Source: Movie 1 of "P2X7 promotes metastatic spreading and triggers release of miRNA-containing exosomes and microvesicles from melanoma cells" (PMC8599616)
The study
The authors examine the P2X7 receptor, a cation channel opened by extracellular ATP, in melanoma. They use patient samples, cultured human and mouse melanoma cell lines and mouse models, together with P2X7 agonists and antagonists.

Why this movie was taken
It is one of three live confocal movies, one per melanoma cell line. This one shows cultured Sk-Mel-28 human melanoma cells exposed to the P2X7 agonist BzATP (500 µM) in a sucrose-based saline solution. Red is PKH26GL, a dye labelling the plasma membrane; green is quinacrine, used to stain ATP and nucleic acids. Single panel, 512 by 512 pixels, 46 frames. The methods give one image every 30 s for 15-30 min after stimulation; there is no printed clock or scale bar. The figure shows cells before and after the agonist, but the exact frame at which it was added is not stated, so it is unsure whether the first frames precede it.

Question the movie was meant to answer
Do the cells, their membranes and the space around them change during exposure to the P2X7 agonist, and if so how, when and where are the two dyes seen?

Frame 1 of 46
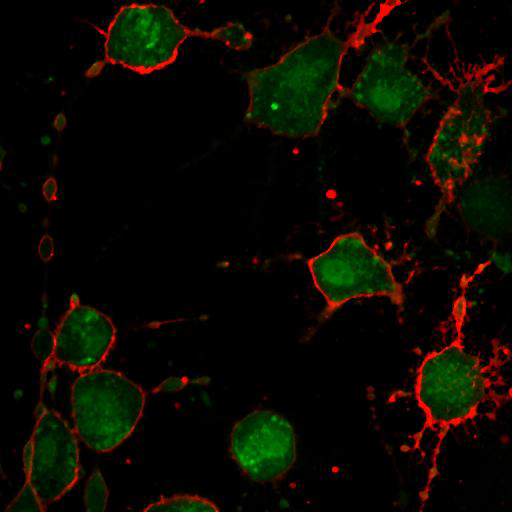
These Sk-Mel-28 melanoma cells still hold their contents inside intact surface membranes: PKH26 traces a nearly continuous rim around most bodies, and quinacrine stays within it. Quinacrine fills the cytoplasm diffusely, marks an oval nucleus in some cells, as expected for a nucleic-acid-binding dye, and gathers in puncta, probably acidic vesicles, where it is known to accumulate alongside stored ATP. It therefore cannot by itself separate ATP from nucleic acids.

The cells differ in shape. Some are rounded; others are polygonal and still anchored by processes. One cell bristles with branched, membrane-rich extensions, and a neighbour shows PKH26 patches across its body, probably folded surface or internalised membrane. Thin processes carry bead-like swellings, some with quinacrine inside a membrane rim; these could be retraction fibres, varicosities or early stress. Small PKH26 particles lie between cells and may be shed membrane or dye aggregates.

P2X7 normally responds to high extracellular ATP, letting sodium and calcium in and potassium out. In other cells, sustained opening drives blebbing, vesicle shedding and large-molecule permeability. BzATP tests whether that happens here; sucrose saline, if low in ions, would favour strong P2X7 responses. Whether agonist is already present is unknown, so the rounding and beading cannot yet be attributed to it.

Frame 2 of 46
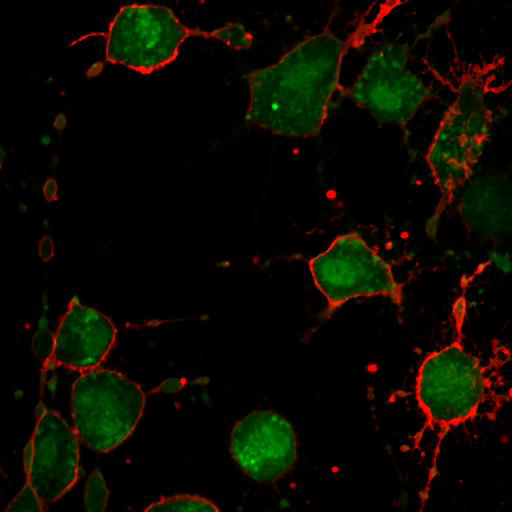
The cells keep their volume, anchorage and surface barrier over this interval, about 30 s by the stated sampling. PKH26 still outlines the same bodies, and quinacrine stays in the same cytoplasm, puncta and nuclei, with no new blebs and no leakage. The beads along the processes also hold their places, so they look like standing varicosities rather than a fast response just beginning.

What moves is thin or free membrane. The upper rounded cell now shows a longer, curved PKH26-positive filament where only a stub was visible, probably a flexible filopodium or retraction fibre swinging into the optical section; growth is possible but one step cannot show it. Two bright PKH26 particles have appeared in the medium, near the polygonal cell and beside the branched one. They lack obvious quinacrine and neither was seen leaving a cell, so drifting vesicles or dye aggregates are likelier than fresh shedding. If BzATP is already present, P2X7 currents could be flowing without yet reshaping the cells.

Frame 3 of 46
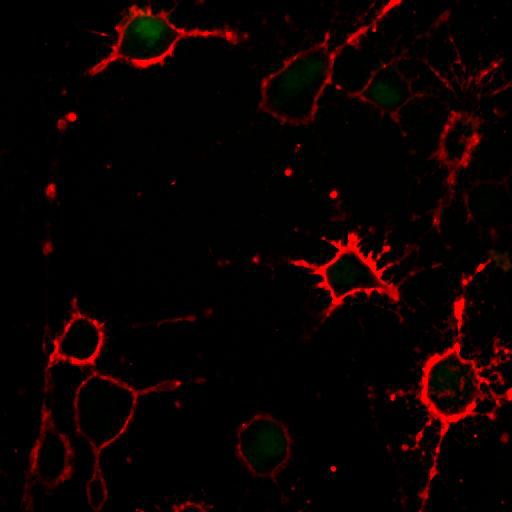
The cells have abruptly shrunk and lost most of their quinacrine, so agonist probably arrived in this interval and the first two frames were likely baseline. Bodies across the field contract, and a gap opens between the two touching cells. PKH26 rims thicken and sprout short spikes, most clearly on the polygonal cell, suggesting surplus membrane folding and retraction fibres left at old attachments. Beads on the long process collapse into compact PKH26 spots without visible quinacrine.

Shrinkage fits potassium and chloride leaving through P2X7-linked conductances faster than sodium enters from low-ion saline, though a tonicity change on addition could contribute. Quinacrine could exit through a large-molecule pathway, through vesicle release, or after acidic stores lose their pH gradient; dilution or an acquisition change could also dim it. Its weak remnant in several cells is central, perhaps nuclear. Since PKH26 still encloses the bodies, they have not broken apart, but this does not show that their membranes remain impermeable.

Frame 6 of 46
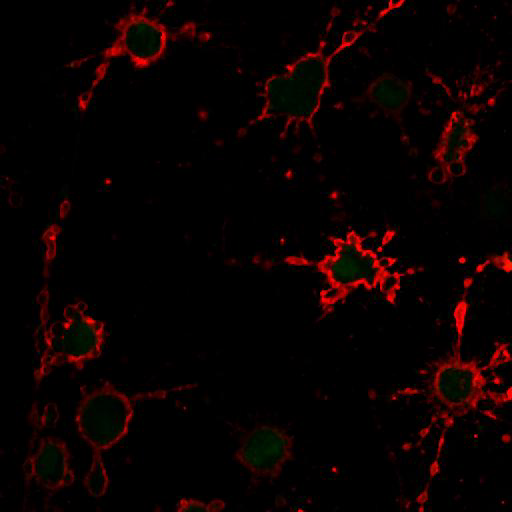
The cells finish retracting and reach their lowest quinacrine, then start both to bleb and to regain dye. In the first step the uppermost left cell, which had kept about half its quinacrine, rounds up and loses most of it, later than its neighbours, and spikes multiply around several bodies, probably retraction fibres left as the cortex pulls inward. The minimum comes at about frames 4-5; by frame 6 most bodies are already slightly brighter, so net dye loss lasts only a minute or two. Balloon-like, PKH26-bounded blebs become obvious only at the end, on the small cell at lower left and the slender upper-right cell. The polygonal cell's spikes give way to scallops and hollow loops, the lobed upper cell bulges outward, and compact beads on the long process become hollow compartments.

Inflation of previously thin structures suggests local water entry with ions, or cytoplasm forced through weakened cortex attachments; P2X7-driven calcium entry and Rho/ROCK contraction cause blebbing in some other cells. Most blebs hold little visible quinacrine, so the returning dye appears first in the bodies, perhaps bound to nucleic acid. Some loops look isolated, but out-of-plane stalks could still connect them, so shedding is unproven.

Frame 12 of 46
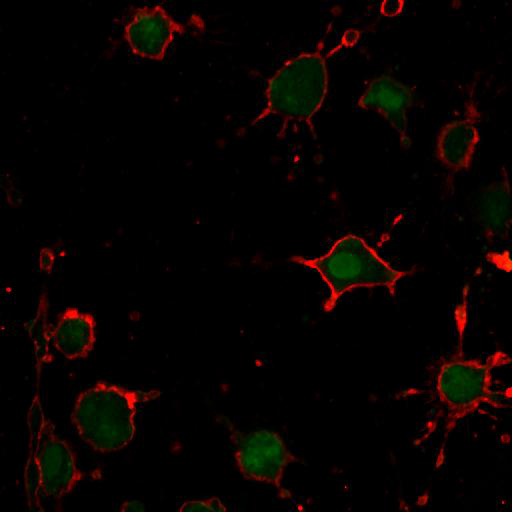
The cells are recovering volume, and many surface protrusions return to the body while others deflate or break. The polygonal cell shows the first course best: its scallops and loops inflate, fuse into the outline and leave a smooth, spread body on its old anchors, its dye-filled section growing by about two thirds. Much of its earlier "blebbing" was therefore probably re-expansion of collapsed membrane. The small lower-left cell's true blebs enlarge first, then shrink to a compact PKH26-rich cap, as blebs do when an actomyosin cortex reforms. The large lower-left cell also expands, but its stalked balloon is not visibly taken in: it deflates and folds by frame 9, loses its visible stalk, and leaves a small PKH26 remnant between this cell and its neighbour. The uppermost left cell's long beaded process parts between frames 6 and 8, its near end withdrawing and its far end remaining as a folded chain.

Water probably follows sodium and other solutes inward, through P2X7 or volume-regulating transporters; relaxation after an osmotic shock would look similar.

Quinacrine brightens gradually, two- to fourfold despite swelling, diffusely and in the polygonal cell's oval nucleus, without clearly restoring the original puncta. Re-uptake, or release from vesicles and binding to nucleic acid, could explain this. Recovery is uneven: the lower-right cell keeps beaded fibres, and the lobed upper cell's process has become separated swellings.

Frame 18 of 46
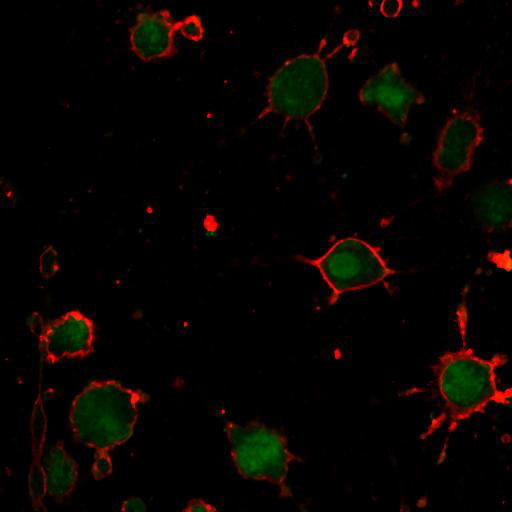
The cells keep swelling and reclaiming collapsed membrane, now including those that lagged. The small lower-left cell shows how: separate hollow compartments beside it join into a PKH26-bounded lobe with almost no quinacrine, which opens into the body and then begins to fill with dye. Membrane probably reseals or reconnects first, with cytoplasm following. Nearby, two small loops become one, consistent with fusion or loss of a narrow constriction.

The collapsed remnant below the large lower-left cell also revives. At frames 13-14 it reinflates, and a quinacrine-filled neck briefly joins it to that cell while its other side meets the neighbour's process. The neck narrows again by frame 15, and by frame 18 a hollow compartment hangs from the large cell. Whose membrane it is remains unsure, but membrane that looked discarded could still reconnect.

The polygonal cell's concave edges turn convex, suggesting internal pressure stretching its cortex between anchors. The lower-right cell loses many fine spikes as its body enlarges, and the bottom-centre and slender upper-right cells also expand. Continued solute and water entry fits, as does volume regulation with respreading.

Quinacrine brightens further in most bodies, about twofold in the small lower-left cell, then levels off near frame 17, while the polygonal cell starts to slip. A bright PKH26 cluster drifts through the medium; its slight quinacrine signal is offset, perhaps by motion between channels, and no cell is seen releasing it.

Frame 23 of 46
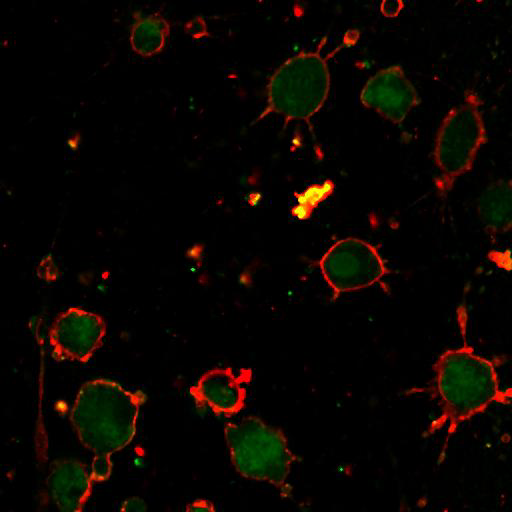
The medium now fills with particles carrying both dyes while the attached cells go on rounding up and several begin to dim. Particles with PKH26 and quinacrine, plus quinacrine-only specks, multiply from about frame 21. A large aggregate appears as PKH26 alone, then shows both dyes one frame later, probably because it moved between channels. A rounded cell with a thick, ragged membrane and sparse quinacrine also arrives abruptly above the bottom-centre cell, so it probably detached elsewhere and settled. Vesicles or debris from cells outside the view, dye aggregates, or unresolved local shedding could all supply the smaller particles; no attached cell is seen releasing them, and quinacrine cannot show whether they carry ATP or nucleic acid.

Inside the polygonal cell quinacrine falls by about a third, and the lower-right and bottom-centre cells dim by some 15%. Slow leakage, dilution by swelling, bleaching or a focus change could cause this, and their PKH26 rims stay closed.

The uppermost left cell's stalk to its ring-shaped compartment disappears from the section at frame 21, its rim thins and the ring shrivels, consistent with separation or with membrane leaving the focal plane. The long hollow process at lower left flattens. Meanwhile, the star-shaped cell fills its concave sides, the polygonal cell loses its longest anchor, and the dim lower-left cell swells against its neighbour's stalked compartment.

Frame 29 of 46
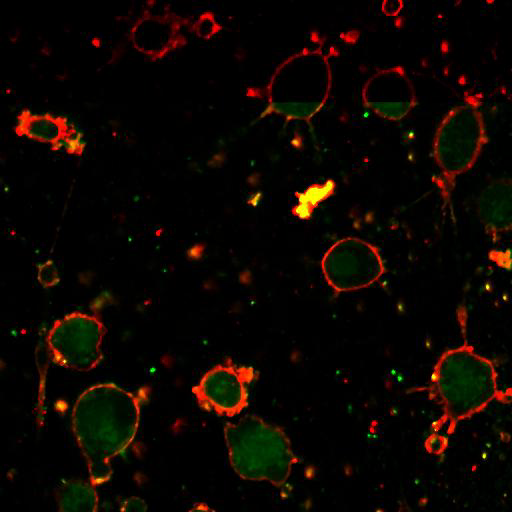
The cells keep reclaiming protrusions, but quinacrine slips further in some of them. The polygonal, lower-right and bottom-centre bodies lose another fifth to a third since frame 23, while the large lower-left cell and, until frame 28, the upper cells hold steady; slow leakage, dilution or bleaching could each explain so uneven a decline. The sudden blackout in the upper cells at frame 29 is not release: quinacrine stops along one straight line across two separate cells, and nearby particles lose it too, so detection probably changed mid-scan.

The large lower-left cell best shows recovery, as the neck to its stalked compartment widens until the two share an open interior. The polygonal cell loses more spikes and rounds up, consistent with continuing pressure or loss of anchors. The collapsed bead on the long left process reopens as a hollow ring.

Quinacrine increasingly accompanies PKH26 on rims and thin fibres, perhaps as dye or debris from the medium binds to membrane. Debris multiplies, and another ragged cell arrives abruptly on the left in frame 27, probably already detached. The uppermost left cell's PKH26 rim becomes broad and ragged, but its quinacrine was steady to frame 28 and its ring is linked to it again in several frames, so renewed blebbing or unfolding is likelier than breakdown. A hollow ring also appears abruptly beneath the lower-right cell, first as PKH26 alone, so it probably drifted in.

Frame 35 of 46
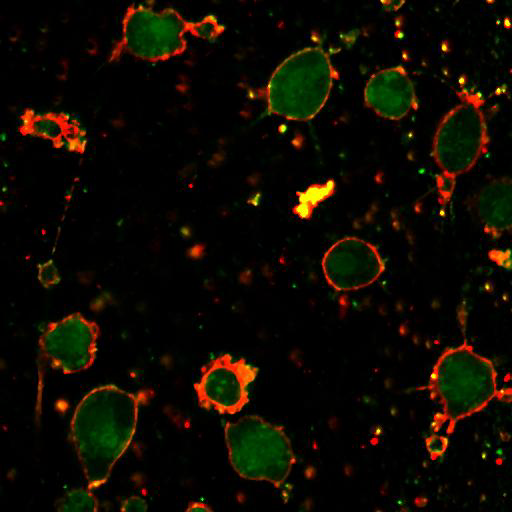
The cells keep reclaiming displaced membrane, and from frame 33 their quinacrine climbs again. From frame 30 it is visible once more in the upper cells and nearby particles, confirming that the blackout was in detection. By frame 35 nearly every attached cell is brighter than at frame 31, including the polygonal cell that had been fading, so dye is returning to bodies that still enclose it, or detection is improving.

The uppermost left cell, small until now, shows the largest expansion: its dye-filled section about doubles, its ragged rim tightens around the contents, and a clear neck links it to its ring-shaped compartment. Renewed water entry and unfolding of stored membrane would fit.

The large lower-left cell's neck disappears as its stalked compartment merges into a single teardrop body, consistent with continued water entry and cortical relaxation. Beneath the slender upper-right cell, folded membrane opens into a hollow compartment.

Recovery is not universal. The left late-arriving cell, which settled at upper left, stays collapsed, with crowded PKH26 folds around little quinacrine. The small lower-left cell, present from the start, grows more scalloped yet keeps its dye. The central late arrival's PKH26 collar thickens from frame 34, perhaps by blebbing, membrane folding or settling. It retains quinacrine, including bright central spots that may be nucleoli.

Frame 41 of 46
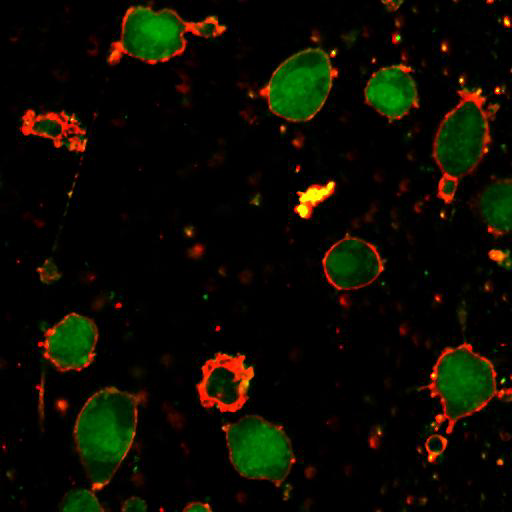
The attached cells take quinacrine back strongly, while both late arrivals lose it. Over these six frames nearly every attached cell brightens about 1.5- to 1.8-fold, and several upper and lower-left cells now exceed their level at the start; nuclei stand out more clearly in two upper cells. Re-uptake from the medium with nucleic-acid binding fits. A detection change could contribute, but it would not explain why the late arrivals dim at the same time.

The central late arrival keeps its thick, folded collar but loses about a quarter of its quinacrine and most of its bright central spots, while membrane intrudes into the body. Leakage through a failing barrier is plausible, though folding or a tilt in focus could also hide the dye. The left late arrival stays collapsed and dims slightly. The small lower-left cell, a resident, behaves like its attached neighbours: its scalloped PKH26 rim draws into a smoother outline as quinacrine brightens inside.

Most established cells hardly swell further, suggesting that volume is nearing a new balance, though the uppermost left, large lower-left and slender cells still gain some 15-25% in section.

Beneath the slender cell, the compartment tightens around dye-containing cytoplasm, and the ring below the lower-right cell rounds up. On the far left, the hollow bead deflates. Debris thins, probably by settling or drifting, with no new shedding evident.

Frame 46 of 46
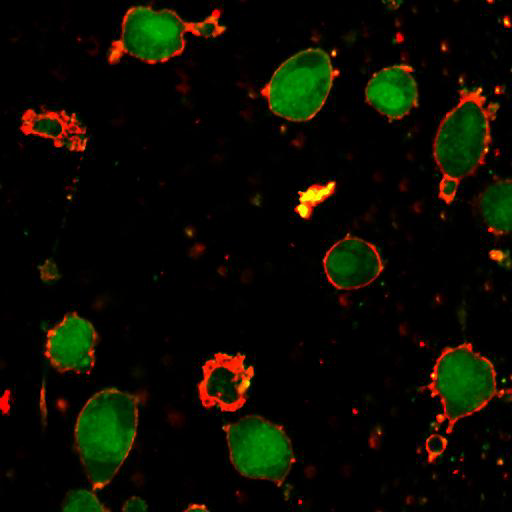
Most cells have reached a plateau: over roughly two and a half minutes, they keep their volume and PKH26 rims, with nuclei still distinct in several. Quinacrine creeps up rather than falls, by a tenth or less in most and by about a fifth in the two neighbouring lower-left cells, so dye is still being gained or held. Solute and water fluxes are probably near balance, though this does not show whether P2X7 has closed or desensitised, or whether the cells will survive.

The small lower-left cell changes slightly more than its neighbours. Its rim stays beaded and becomes a little knobblier at its lower right edge from about frame 43, while a small rounded quinacrine-rich body persists just inside. Mild blebbing from a weak cortex, or unresolved membrane folds, could explain this. Its body keeps its dye, so there is no sign of general leakage.

The central late arrival stays collared and dim, and the left late arrival stays collapsed. The nearby beaded fibre fades, perhaps by thinning or leaving focus. A PKH26-rich fragment without visible quinacrine drifts in and lodges at the left edge, while other debris thins. No attached cell visibly sheds vesicles or bursts here.

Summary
P2X7 opens to extracellular ATP or BzATP and passes cations; water then follows net solute movement, while cortex and membrane reserves set cell shape. At the stated 30 s interval, frames 1-2 (0-0.5 min) look like baseline: spread cells with intact rims and diffuse plus punctate quinacrine. By frame 3 (1 min) the cells shrink and dim abruptly, leaving spikes and, by frame 6 (2.5 min), loops and blebs. From frame 6 most bodies regain dye and re-expand; some protrusions rejoin them, while others deflate or break. Quinacrine levels off near frame 17 (8 min), sags in several cells to about frame 31 (15 min), then climbs from frame 33 (16 min). By frame 46 (22.5 min) most cells plateau, rounder and often smaller in section than at first, with quinacrine near or above its starting level.

Two ragged cells arrive from outside the view, at frames 23 and 27. Neither recovers.

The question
Partly. Cells and membranes clearly change: they contract between frames 2 and 3, protrude by frame 6, then recover and round up. Quinacrine is lowest at frames 4-5. Around the cells, PKH26 particles are present from the start; particles carrying both dyes, and quinacrine-only specks, become numerous from about frame 21 (10 min), peak near frames 30-35, then thin. No attached cell was clearly seen shedding them. Both companion movies also lose cell quinacrine early, and in one the medium then fills with far more particles of both dyes while the cells stay dark, so recovery is not general. Agonist timing is inferred, and without vehicle or antagonist movies neither the shrinkage nor the particles can be assigned to P2X7. Quinacrine cannot distinguish ATP from nucleic acid.

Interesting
First, collapsed membrane can reconnect. Below the large lower-left cell a stalked balloon shrivels to a remnant by frame 10, reinflates at frames 13-14, and merges with the cell between frames 28 and 35. Protrusions may be reversible membrane reserves rather than committed vesicles. I am confident of the merger, less of its mechanism or of whose membrane it is, since a neighbour also touches it. Z-stacks with an actin reporter, with and without ROCK inhibition, would test it.

Second, quinacrine returns in two waves, mainly as diffuse and nuclear signal, without clearly restoring the original puncta. Acidic stores, where quinacrine can mark lysosomes (PMC4750035), may have discharged or lost their pH gradient, with dye rebinding to nucleic acid. I am moderately sure of the pattern: detection failed across part of one frame, but the late rise spares both late arrivals, so it is not gain alone. LysoTracker, an ATP sensor and bafilomycin would help.

Third, tracked cells mostly recovered, whereas both late arrivals stayed collapsed or collared and dimmed as the others brightened. Attachment may aid recovery, or these cells may have been damaged before arriving. With only two cells, confidence is low. Adherent and suspended cells could be compared using a viability dye, BzATP, a P2X7 antagonist and osmotically matched vehicle.

